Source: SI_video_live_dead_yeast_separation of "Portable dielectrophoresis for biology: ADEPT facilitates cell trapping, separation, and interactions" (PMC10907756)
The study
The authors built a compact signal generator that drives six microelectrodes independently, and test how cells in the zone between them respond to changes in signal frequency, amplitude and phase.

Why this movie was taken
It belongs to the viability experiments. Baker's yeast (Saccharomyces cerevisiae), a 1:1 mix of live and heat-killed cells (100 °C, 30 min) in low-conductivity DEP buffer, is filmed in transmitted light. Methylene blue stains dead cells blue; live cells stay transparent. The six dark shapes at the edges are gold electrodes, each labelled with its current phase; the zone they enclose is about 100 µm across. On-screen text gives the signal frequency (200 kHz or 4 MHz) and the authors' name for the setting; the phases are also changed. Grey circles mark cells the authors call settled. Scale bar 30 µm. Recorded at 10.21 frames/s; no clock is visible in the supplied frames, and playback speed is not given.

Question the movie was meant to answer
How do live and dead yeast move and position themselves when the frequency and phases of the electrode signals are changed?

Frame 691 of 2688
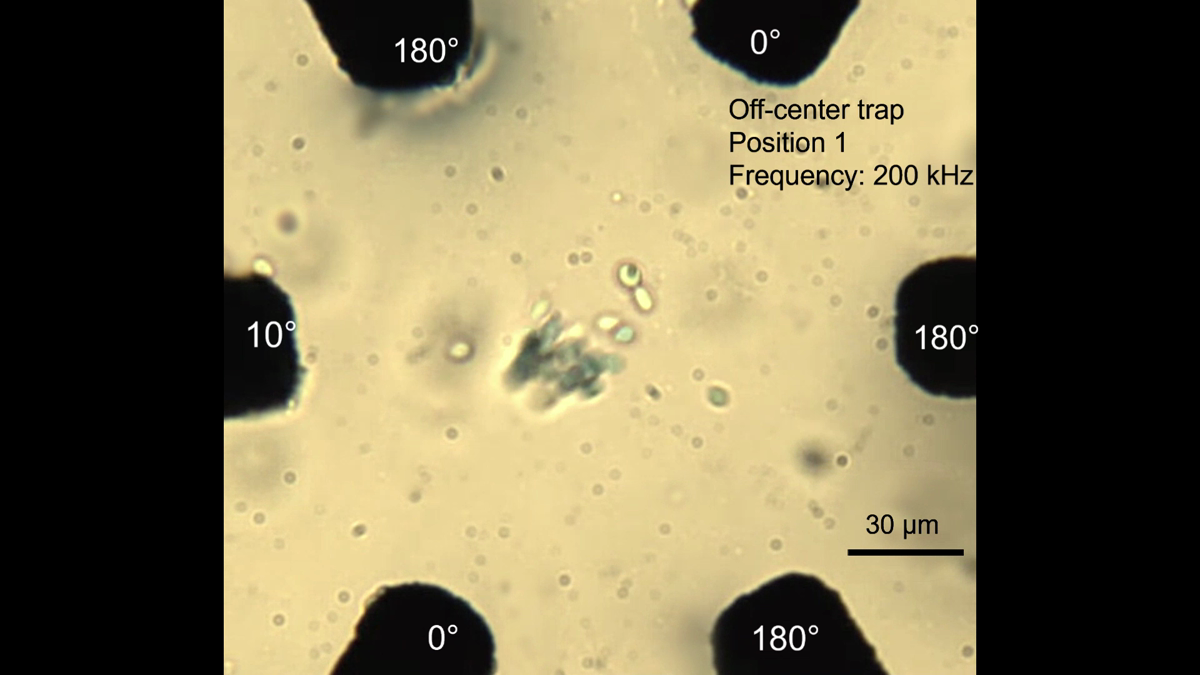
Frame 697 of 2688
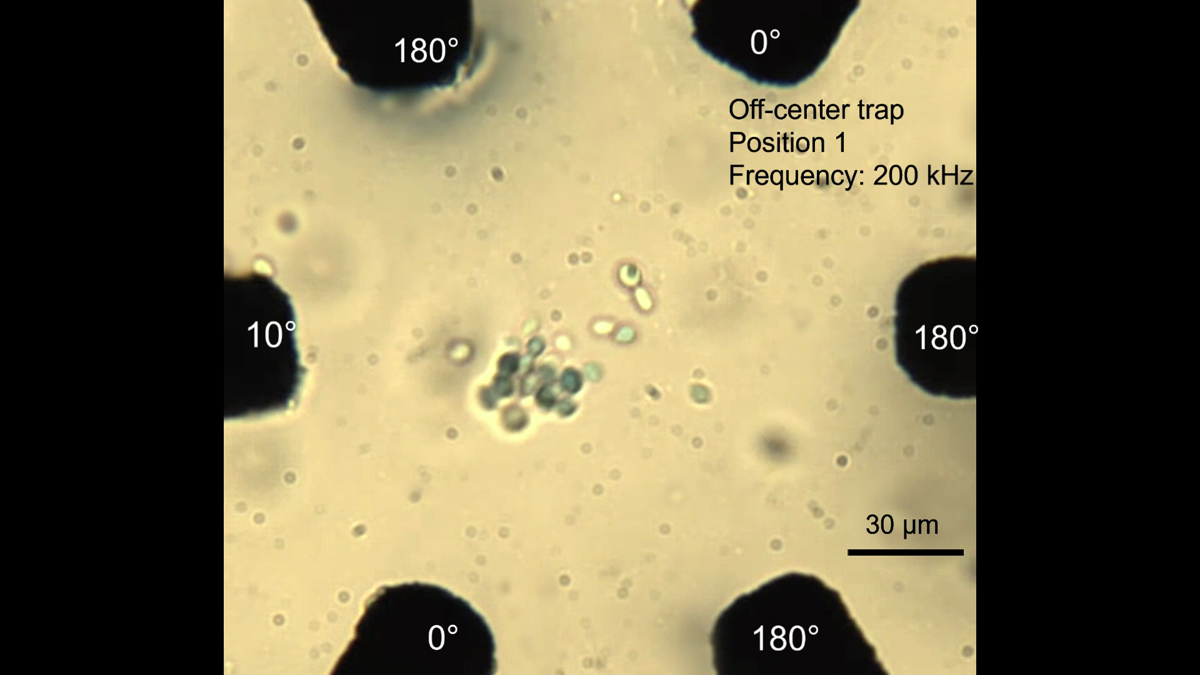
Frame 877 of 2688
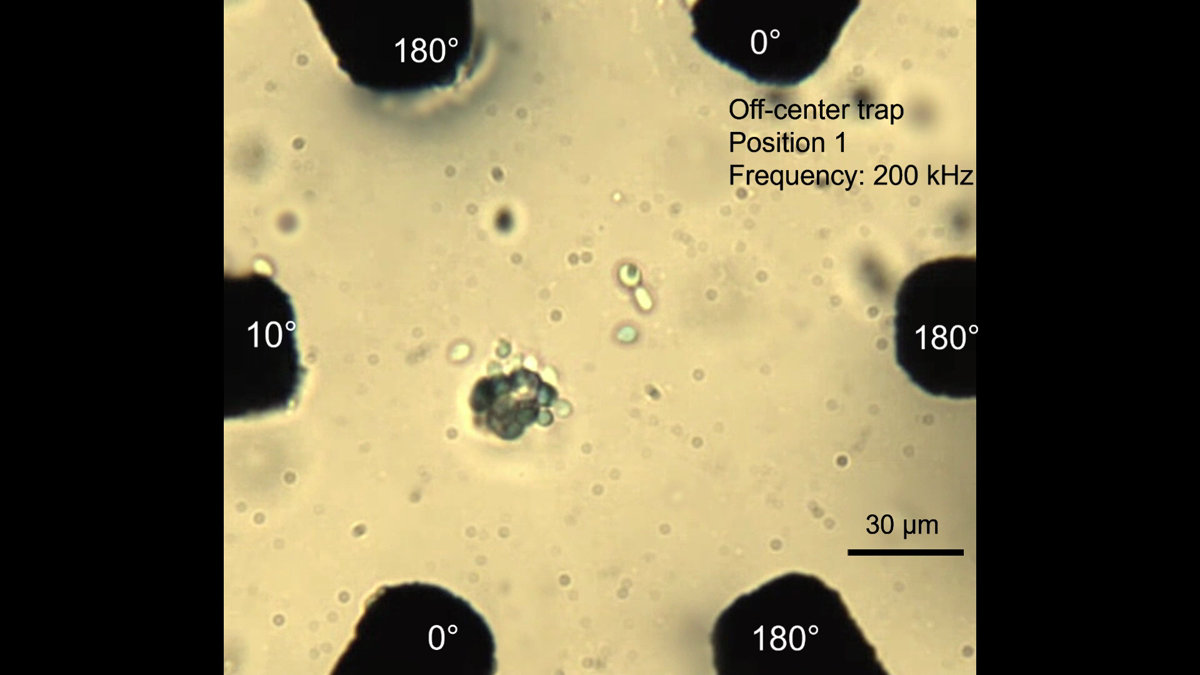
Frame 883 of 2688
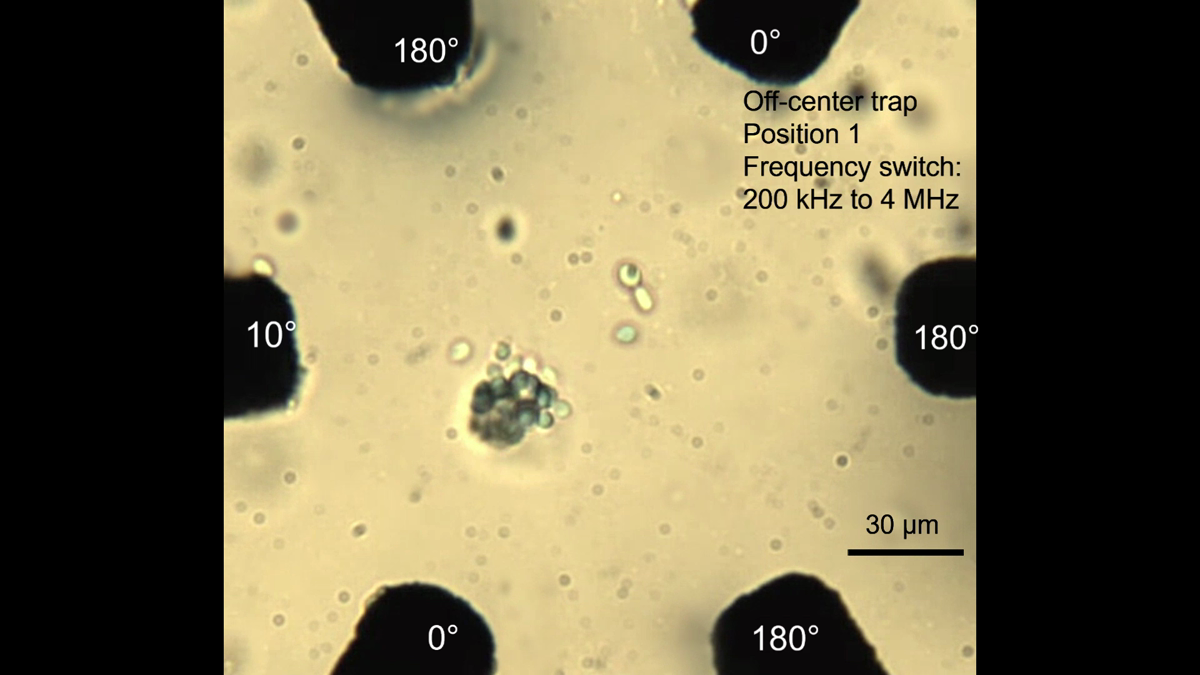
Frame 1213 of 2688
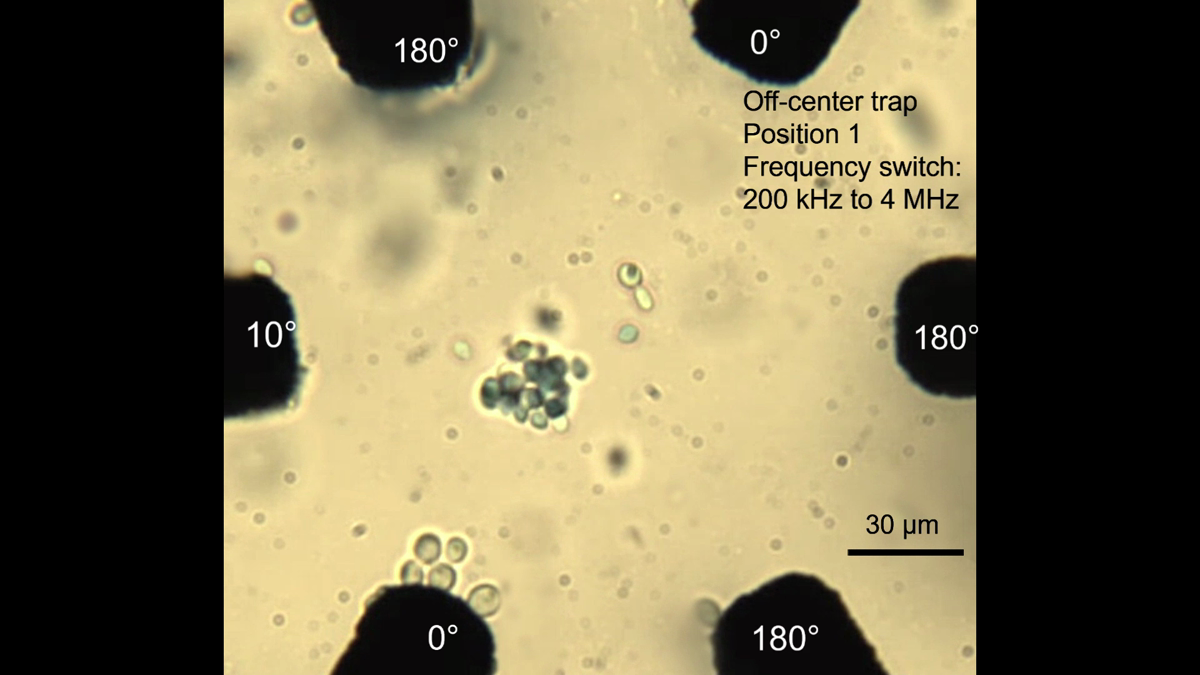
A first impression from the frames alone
The trap moves sideways, although the labelled phases give a nearly left-right symmetric field strength. Seen: the aggregate moves to the lower left in Position 1 (690-697, 2161-2317) and to the upper right in Position 2 (1219-1519). Known physics: if 10° is treated as 0°, both labelled phase sets are antisymmetric under left-right mirroring (left + and right -, upper right + and upper left -, lower left + and lower right -, or the lateral signs swapped). Field strength, and so ordinary DEP, should then be almost mirror-symmetric, with the displaced central null near the vertical midline. Position 1 also has an equivalent in-phase gap between the right and lower 180° electrodes, where no aggregate forms. My notes explained the move by the near-in-phase 10°/0° gap, but that does not say why its mirror partner is ignored. Inference: the 10° offset matters more than expected, electrode amplitudes or the true phases differ from the labels, or a phase-gradient force or fluid flow picks the side.

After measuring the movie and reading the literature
Printed electrode phases do not match trap position
The yeast clump moves sideways to places where the electrode phases printed on the video should not trap it, most likely because the phases are printed beside the wrong electrodes rather than because an unknown force is acting.

Not testable from the files: what voltage each electrode actually carried. The cause below is therefore inferred; the mismatch is seen.

The sideways move is real. With a still stage, one aggregate leaves the centre for the lower left (218°) in Position 1, crosses to the upper right (29°) in Position 2, and returns when the phases are restored. The first reader's symmetry argument is right. With the filmed electrode outlines, the printed phases give a single minimum on the vertical midline, above centre for Position 1 and below for Position 2. The cells miss it by about 0.6 of the half-gap, at over half the median field.

The 10° offset does not matter: other values leave the null in place. None of 1200 sets of amplitude and phase errors recovers the sites. The phase-gradient term is about one sixth of the gradient term there. Flow was not measured.

Giving the same phases to different electrodes does work. Eight of 720 orders, including a 120° turn and a reversed handedness, place 3 of 3 traps within 4 µm. Because those positions chose the order, I tested it without refitting on the older yeast movie, which shows the same chip rotated 180°. It predicts 2 of 2 traps, to 1° in direction and 0.03 of the half-gap; that movie's own labels miss by 0.58-0.59.

The labels are also inconsistent on their face. The two Bacillus movies are one recording turned 180°, yet 4 of 6 electrodes carry different phases. In all, printed phases fail in 5 of 5 off-centre settings across 3 of 3 movies, on at least two chip views.

Evidence against a simple story: the phagocytosis movie, with the same Position 1 labels, needs about a 180° turn rather than 120°, and its cell sits farther out than the model (0.49 against 0.33). Supplementary Fig A1 directions lie off the modelled axes and its relative radii are larger. Where live cells pile up at 4 MHz does not separate printed from remapped phases (Spearman 0.37 and 0.43, both not significant, six gaps). So the remap is supported for this chip only, and rotation, mirror image and other tied orders cannot be told apart.

The separation itself stands: cells go to an ordinary field null (inference). What is left is a caution. Anyone modelling or repeating these traps should check channel order, and the scale bar, before using the printed phases.

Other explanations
(a) Correct labels plus channel gain/phase errors: 0 of 1200 simulated sets up to ±40% and ±30° came within 10 µm at all three sites (best worst-miss 38 µm); remapped order 400/400, 384/400, 180/400. Single-electrode faults: best summed miss 48 µm. About 5%. (b) The 10° offset: 0°, -10°, 10°, 20° leave the null at (593,234). Rejected. (c) Phase-gradient force: curl term is 0.16-0.17 of the gradient term at the observed sites for printed phases; Im K would need to exceed Re K several-fold. About 2%. (d) Fluid flow: side follows the phase switch and is similar at 200 kHz and 4 MHz, and sits at a remapped null; no flow tracer was measured, so not excluded. About 3%. (e) Electrode shape: in the model, insufficient. (f) Drift: ≤0.1 px, rejected.

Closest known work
Nearest opened: PMC10907756 (source): same phase-steered traps at the same places; what is left is only that the printed phases do not produce them and that its own movies label one recording two ways. PMC10673075 (opened, passages): four-electrode chamber, drive modes (++--) and (+-+-), mirror symmetry of DEP forces; same reasoning, theory only, four electrodes, no labelling issue. PMC6189918 (opened, passages): field for arbitrary voltages on parallel electrode arrays; same superposition, different geometry. The authors' reference 33 (2023, Elsevier) was not found in the open corpus and not read; it may hold the wiring or a field map.

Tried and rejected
10° replaced by 0°, 20°, -10°. Heights 0.5-20 µm. Single faults, random errors. 720 permutations, 12 cyclic/reversed orders. MOESM4 labels moved to the main frame: fail, 48.3 and 43.9 µm. Live-cell pile-up as an independent test: withdrawn as decisive, p 0.40 against 0.47, n = 6 gaps. My earlier statement that Fig A1 radii agree with the model is withdrawn: it holds only if the main scale bar (157 µm gap) applies, while A1 draws a 100 µm circle; in relative units A1 (about 0.5) exceeds the model (about 0.34). Chain alignment overlay: not decisive. Automatic MOESM6 cell detection first picked a speck, redone. MOESM6 micrometres assume a 100 µm gap.

